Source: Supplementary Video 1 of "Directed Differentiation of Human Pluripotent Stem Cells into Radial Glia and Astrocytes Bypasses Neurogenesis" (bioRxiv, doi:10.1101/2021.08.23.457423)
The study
The authors develop a serum-free, chemically defined, stepwise protocol to differentiate human pluripotent stem cells into radial glial cells and then astrocytes, and test the identity and function of the cells, including by calcium imaging, co-culture with neurons and grafting into mouse brains.

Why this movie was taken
It is part of the functional description of the astrocytes. It shows a living culture of human iPSC-derived astrocytes at day 50 of differentiation, loaded with a calcium dye (FLIPR Calcium 6 kit; green, brighter when intracellular calcium rises). No stimulus is stated for this movie. Single panel, one image every 0.6 s, 201 frames, so about 2 min if every image is kept. No clock or scale bar is visible in the frames shown; the iPSC line is not stated. A companion movie shows commercial iCell astrocytes as controls.

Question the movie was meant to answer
Does the calcium signal change over time in these cultured cells without added stimulus, and if so, in which cells, how fast and with what spatial pattern?

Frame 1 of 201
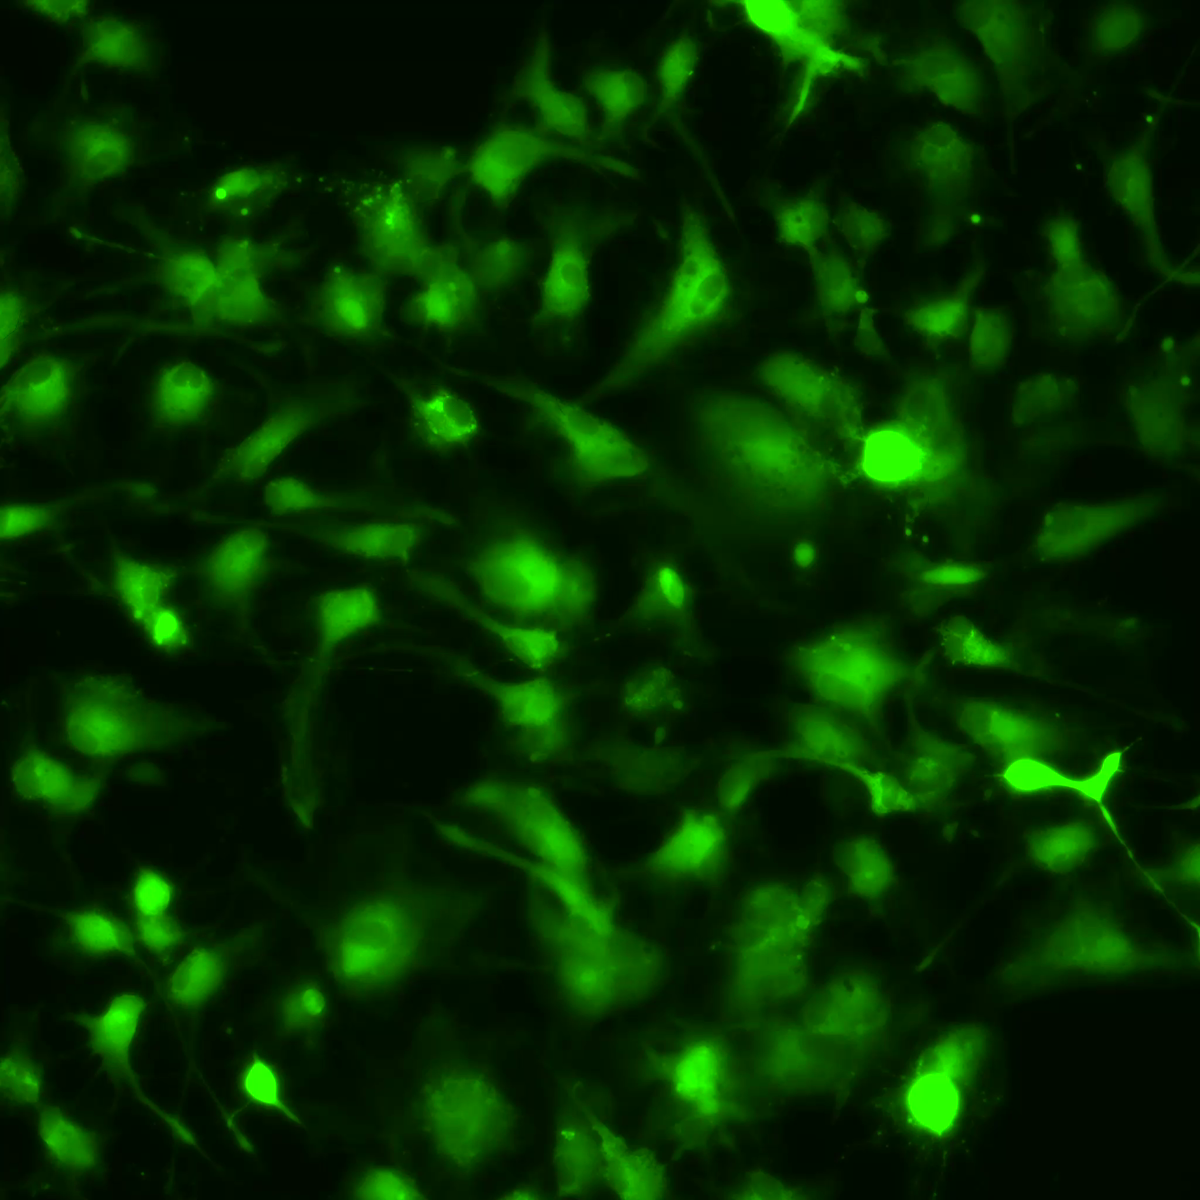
These cells are human iPSC-derived astrocytes at day 50, living in a serum-free culture and loaded with a calcium dye. Astrocytes barely fire action potentials; much of their signalling runs through cytosolic calcium. In astrocytes generally, Gq-coupled receptors for ATP or glutamate drive IP3 production, IP3 receptors release calcium from the ER, and SERCA pumps and plasma-membrane export clear it over seconds to tens of seconds. Calcium can also enter through membrane channels, and IP3 through gap junctions or released ATP can recruit neighbours. With no stated stimulus, the recording asks whether these cells start such events themselves, and whether they act alone or together.

The culture is mixed in form: broad flat cells overlap spindle-shaped ones with long processes, and many touch neighbours, so contact-dependent spread is possible. Most somata hold moderate dye signal, and several show a distinct nuclear outline, consistent with intact, dye-retaining cells. A few compact, rounded cells and one with a thin branched process are far brighter; they may have high calcium, but heavy dye uptake, thickness or poor health would look the same. Brightness in one frame therefore cannot identify active cells; only a change within the same cell can.

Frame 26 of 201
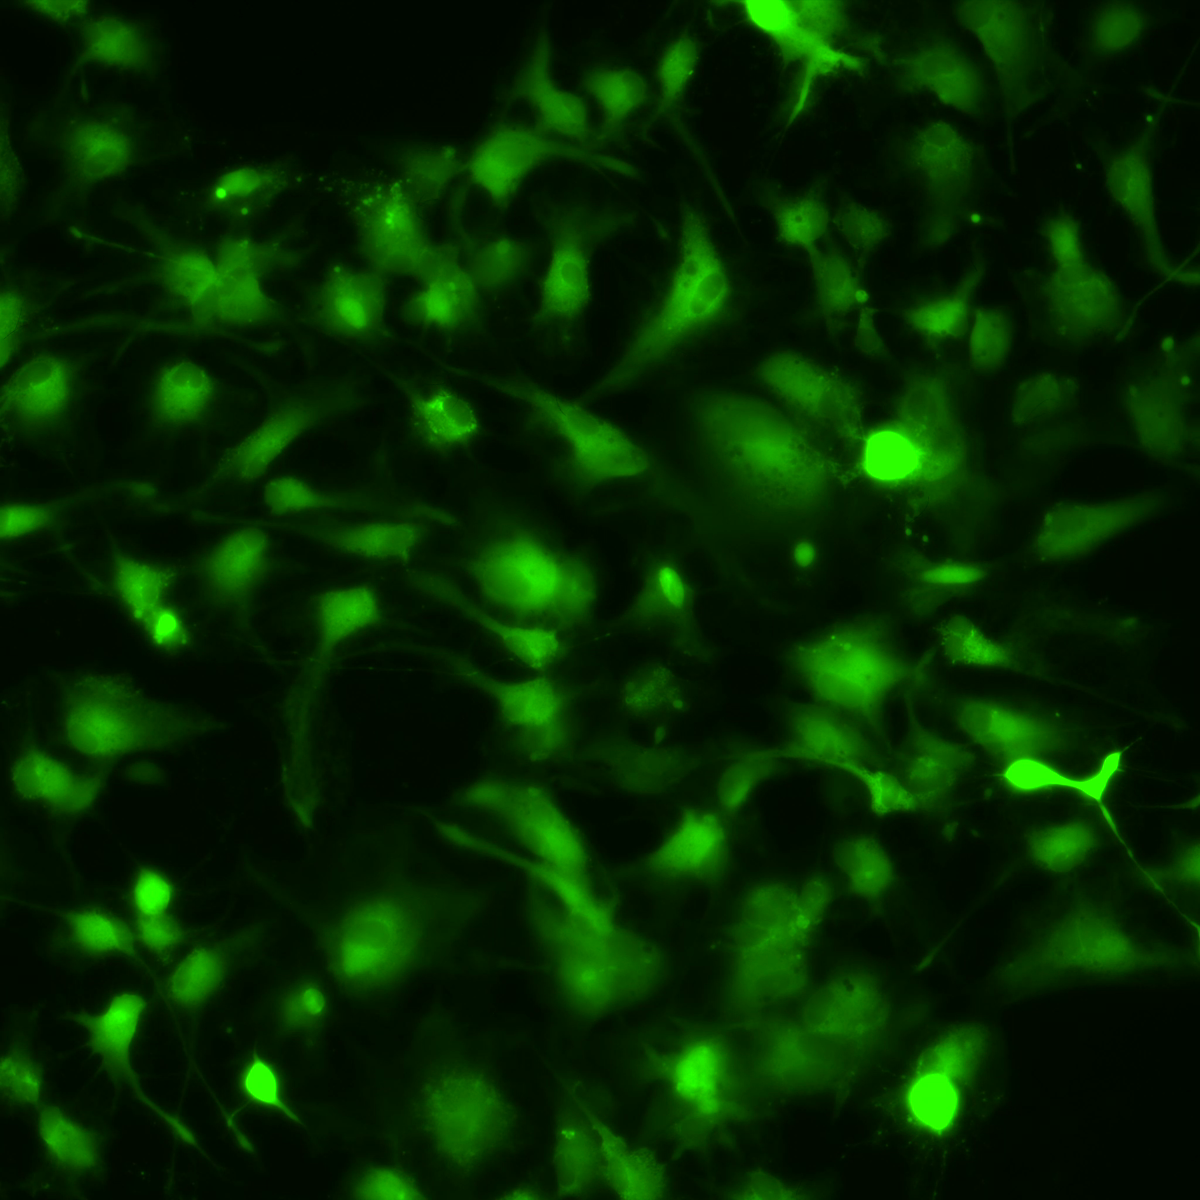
Over these roughly 15 s, the astrocytes stay near resting calcium: no cell body shows a clear rise and fall, and no wave passes between touching neighbours. Release from the ER and calcium clearance are therefore probably close to balance in most cells. Instead, nearly every cell loses a little signal, about 7% in the typical cell. A loss shared this widely fits dye bleaching, although calcium settling after handling could add to it.

The very bright rounded cells and the branched one also stay bright. That makes a brief transient caught at its peak less likely and favours heavy dye loading, thickness or sustained high calcium. Their centres are saturated and could hide changes, and their unsaturated margins dim along with the other cells.

Spontaneous astrocyte events in other cultures are often separated by tens of seconds or more, so a quiet stretch this short does not mean the cells are inactive. Small, brief events in fine processes could also go undetected here.

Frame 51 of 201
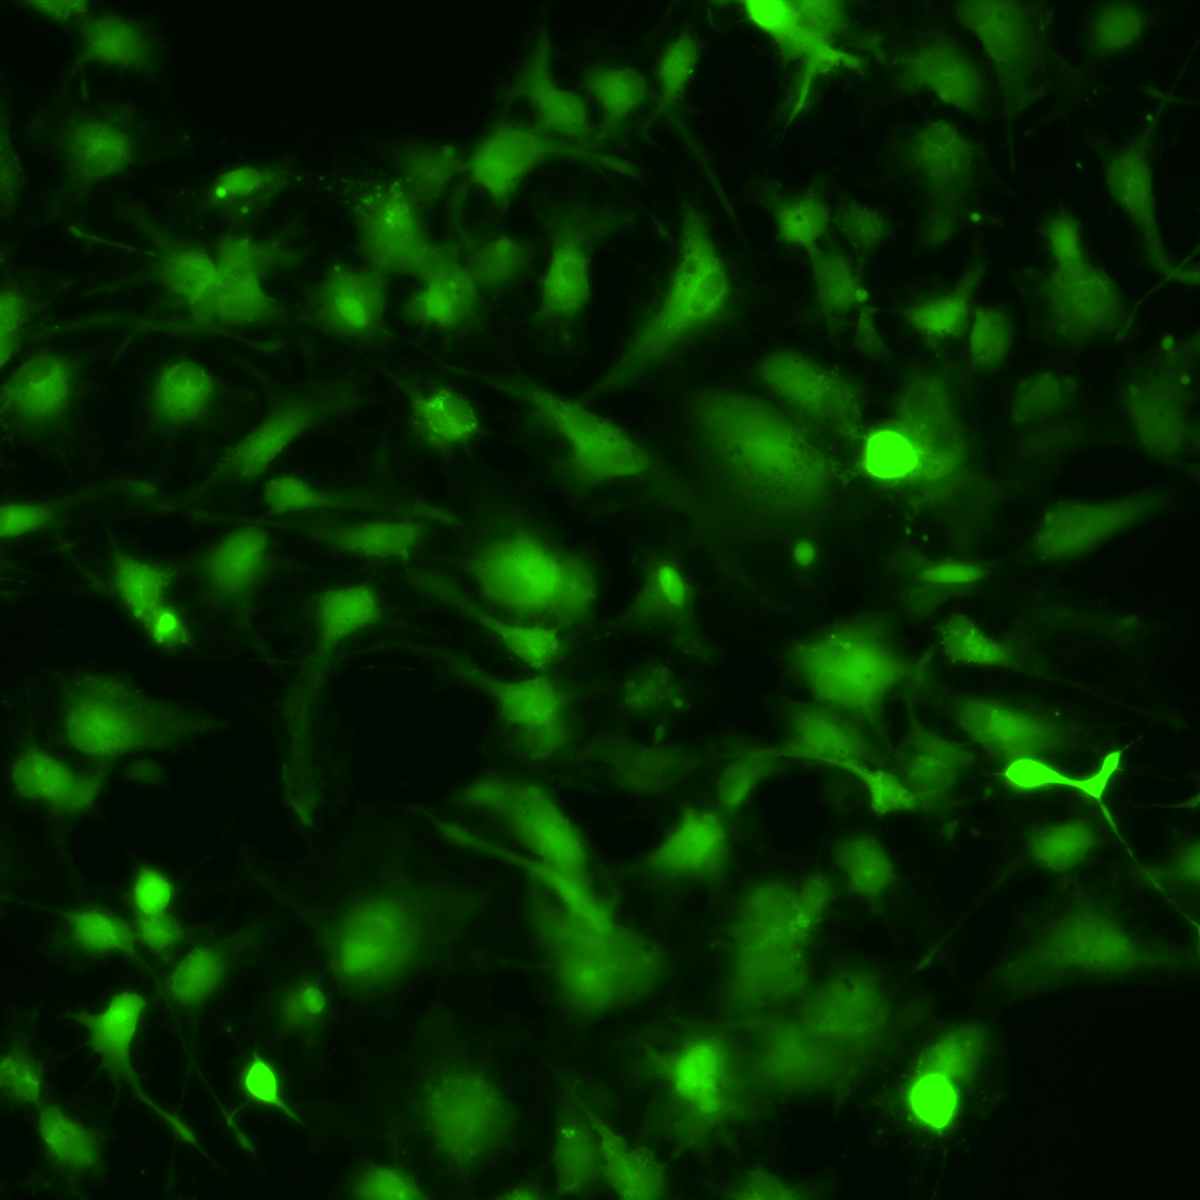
The astrocytes remain near resting calcium for a second 15 s stretch, bringing the quiet period to about 30 s. No cell body brightens and then recovers, and no signal travels along the overlapping processes or between touching cells. The shared dimming continues but slows, reaching about 11% since the start. Some nuclear outlines look softer mainly because the cytoplasm around them dims while the nuclei hold their signal, so dye loss outside the nucleus or slight defocus explains it better than a calcium rise.

Thirty seconds is long enough to make rapid, frequent oscillation in most of these cell bodies unlikely. Release from the ER is probably staying below the level at which IP3 receptors amplify it into a cell-wide rise, while pumps hold the baseline. Contact alone is evidently not producing coordinated activity here, but without an initiating cell, gap-junction or ATP-mediated coupling has not been tested.

The compact bright cells and the branched one keep saturated centres, but their margins and the thin process of the branched cell dim gradually. A short transient is further disfavoured; heavy dye loading and sustained high calcium remain possible.

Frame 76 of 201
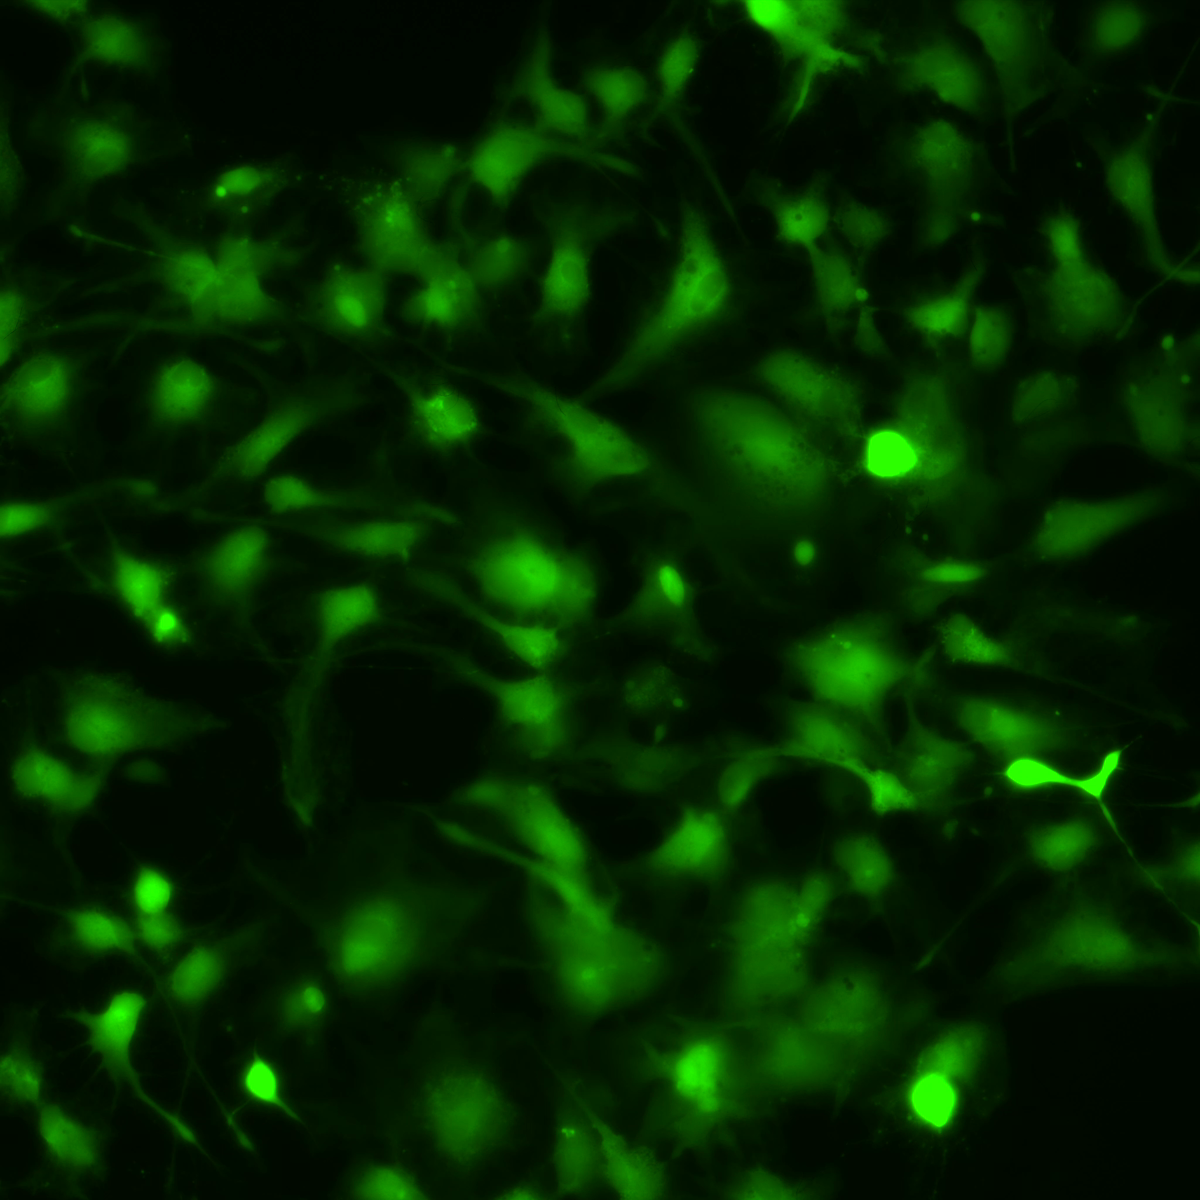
The first astrocyte now starts a calcium rise: the upper cell of the compact pair on the left begins to brighten at about 41 s and is climbing steeply at 45 s. The brighter cell touching its lower edge does not follow, and no wave crosses to other neighbours. A regenerative release from the ER is the likely source, although calcium entry could contribute.

In the compact cell with the patterned nucleus left of centre, the nuclear area itself brightens gradually until its outline is hard to see. A small rise in cytosolic calcium could do this, because calcium passes through nuclear pores and brightens dye in the nucleus. Slow movement of dye into the nucleus is an alternative.

Elsewhere, nuclear outlines fade for another reason. In several rounded and broad cells the nucleus holds nearly the same signal while the surrounding cytoplasm dims, so bleaching or loss of dye held outside the nucleus, or slight defocus, lowers the contrast without any calcium rise. Most cells therefore remain near rest.

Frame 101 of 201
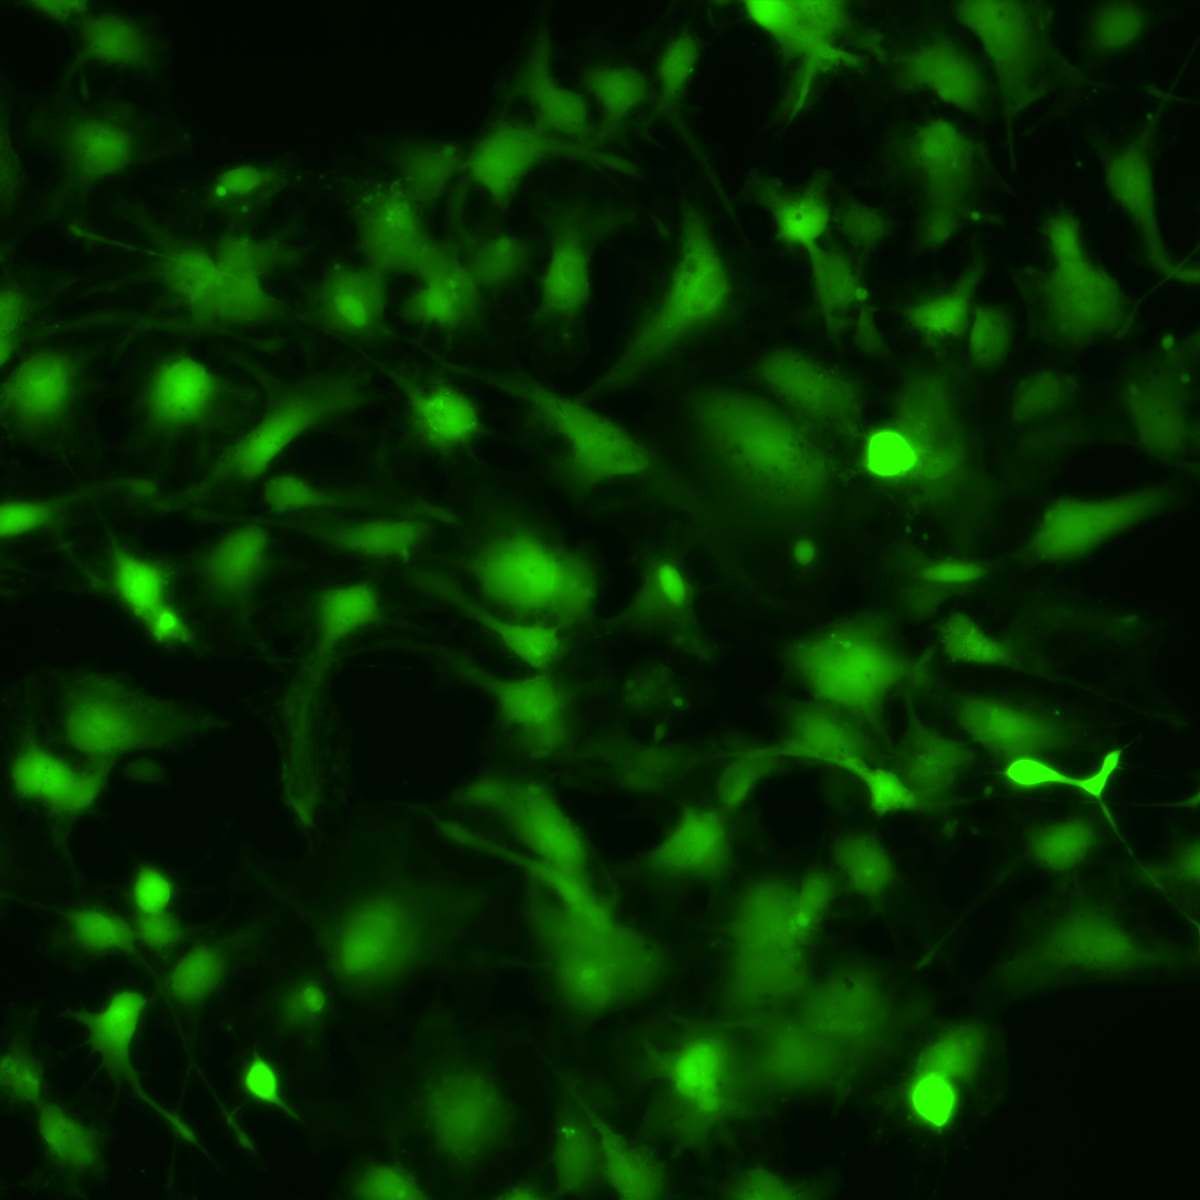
More astrocytes now raise cytosolic calcium without any stated stimulus, in both flanks of the field. The upper cell of the compact left pair, already rising at 45 s, nears its plateau by about 49 s, while the cell touching its lower edge shows no clear event. A rounded astrocyte farther up the left side then climbs, steeply from about 55 s, and is still rising at 60 s. The spindle-shaped cell beside it follows roughly 2 s later. A cell at the left edge and several in the upper right also brighten. Most neighbours hold steady, so a focus or illumination change is unlikely, and bleaching would dim cells.

The rise over seconds, filling whole somata, fits regenerative IP3-receptor release from the ER better than a fast, voltage-driven spike, though calcium entry could contribute. The staggered neighbouring pair might be coupled by gap junctions or ATP, but one such delay could be chance, and no wave continues beyond them. The active sites are separate, suggesting several points of initiation. None has clearly recovered yet, so clearance remains untested.

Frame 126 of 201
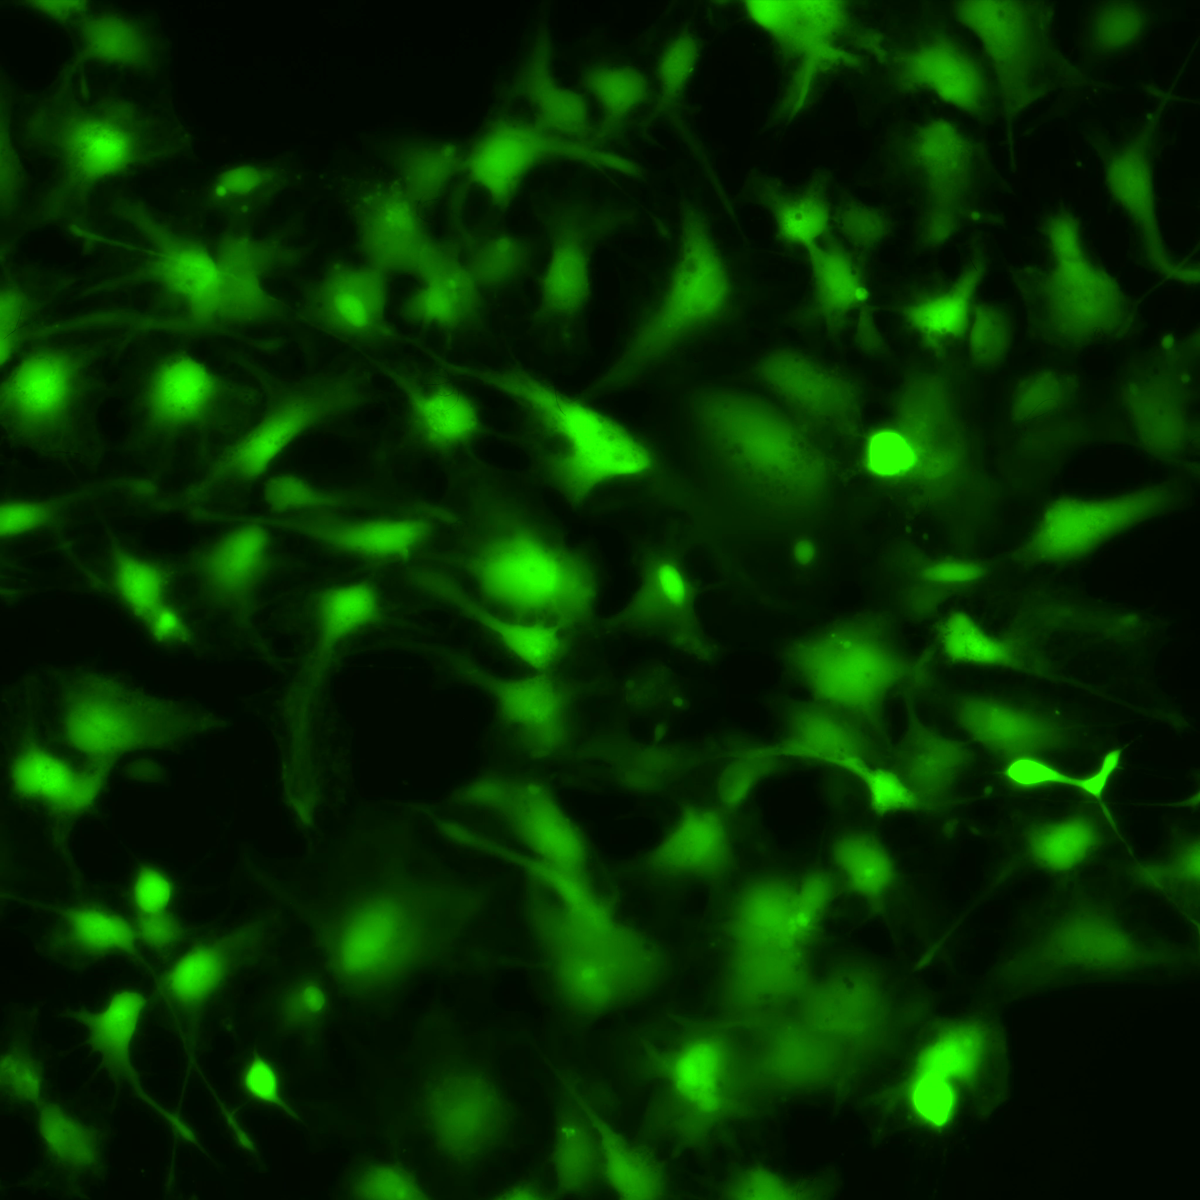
More astrocytes join the activity between 60 and 75 s, and the first recovery appears. The upper cell of the compact left pair passes its peak and gives back about half of its rise, so clearance by SERCA and plasma-membrane export is probably overtaking release there. The cell touching it also dims, but only continues the steady loss of signal it has shown throughout. The rounded astrocyte above stays high, and its spindle-shaped neighbour fades only slightly, so events last many seconds and differ between cells.

The triangular astrocyte left of the broad central cell gives the clearest new rise: it climbs steeply from about 66 s to 73 s and fills soma and process. The large astrocyte below it has been creeping up and now climbs fast. A cell at the upper left rises by 67 s, and the star-shaped one below it only near 75 s. Several right-hand cells also brighten, including the one touching the very bright rounded cell at the lower right.

The broad central cell stays flat beside the triangular one, so contact alone does not recruit it, and the lower centre has no responders yet. The staggered onsets fit local IP3-driven release, though a shared diffusible signal such as ATP could be raising excitability across whole areas.

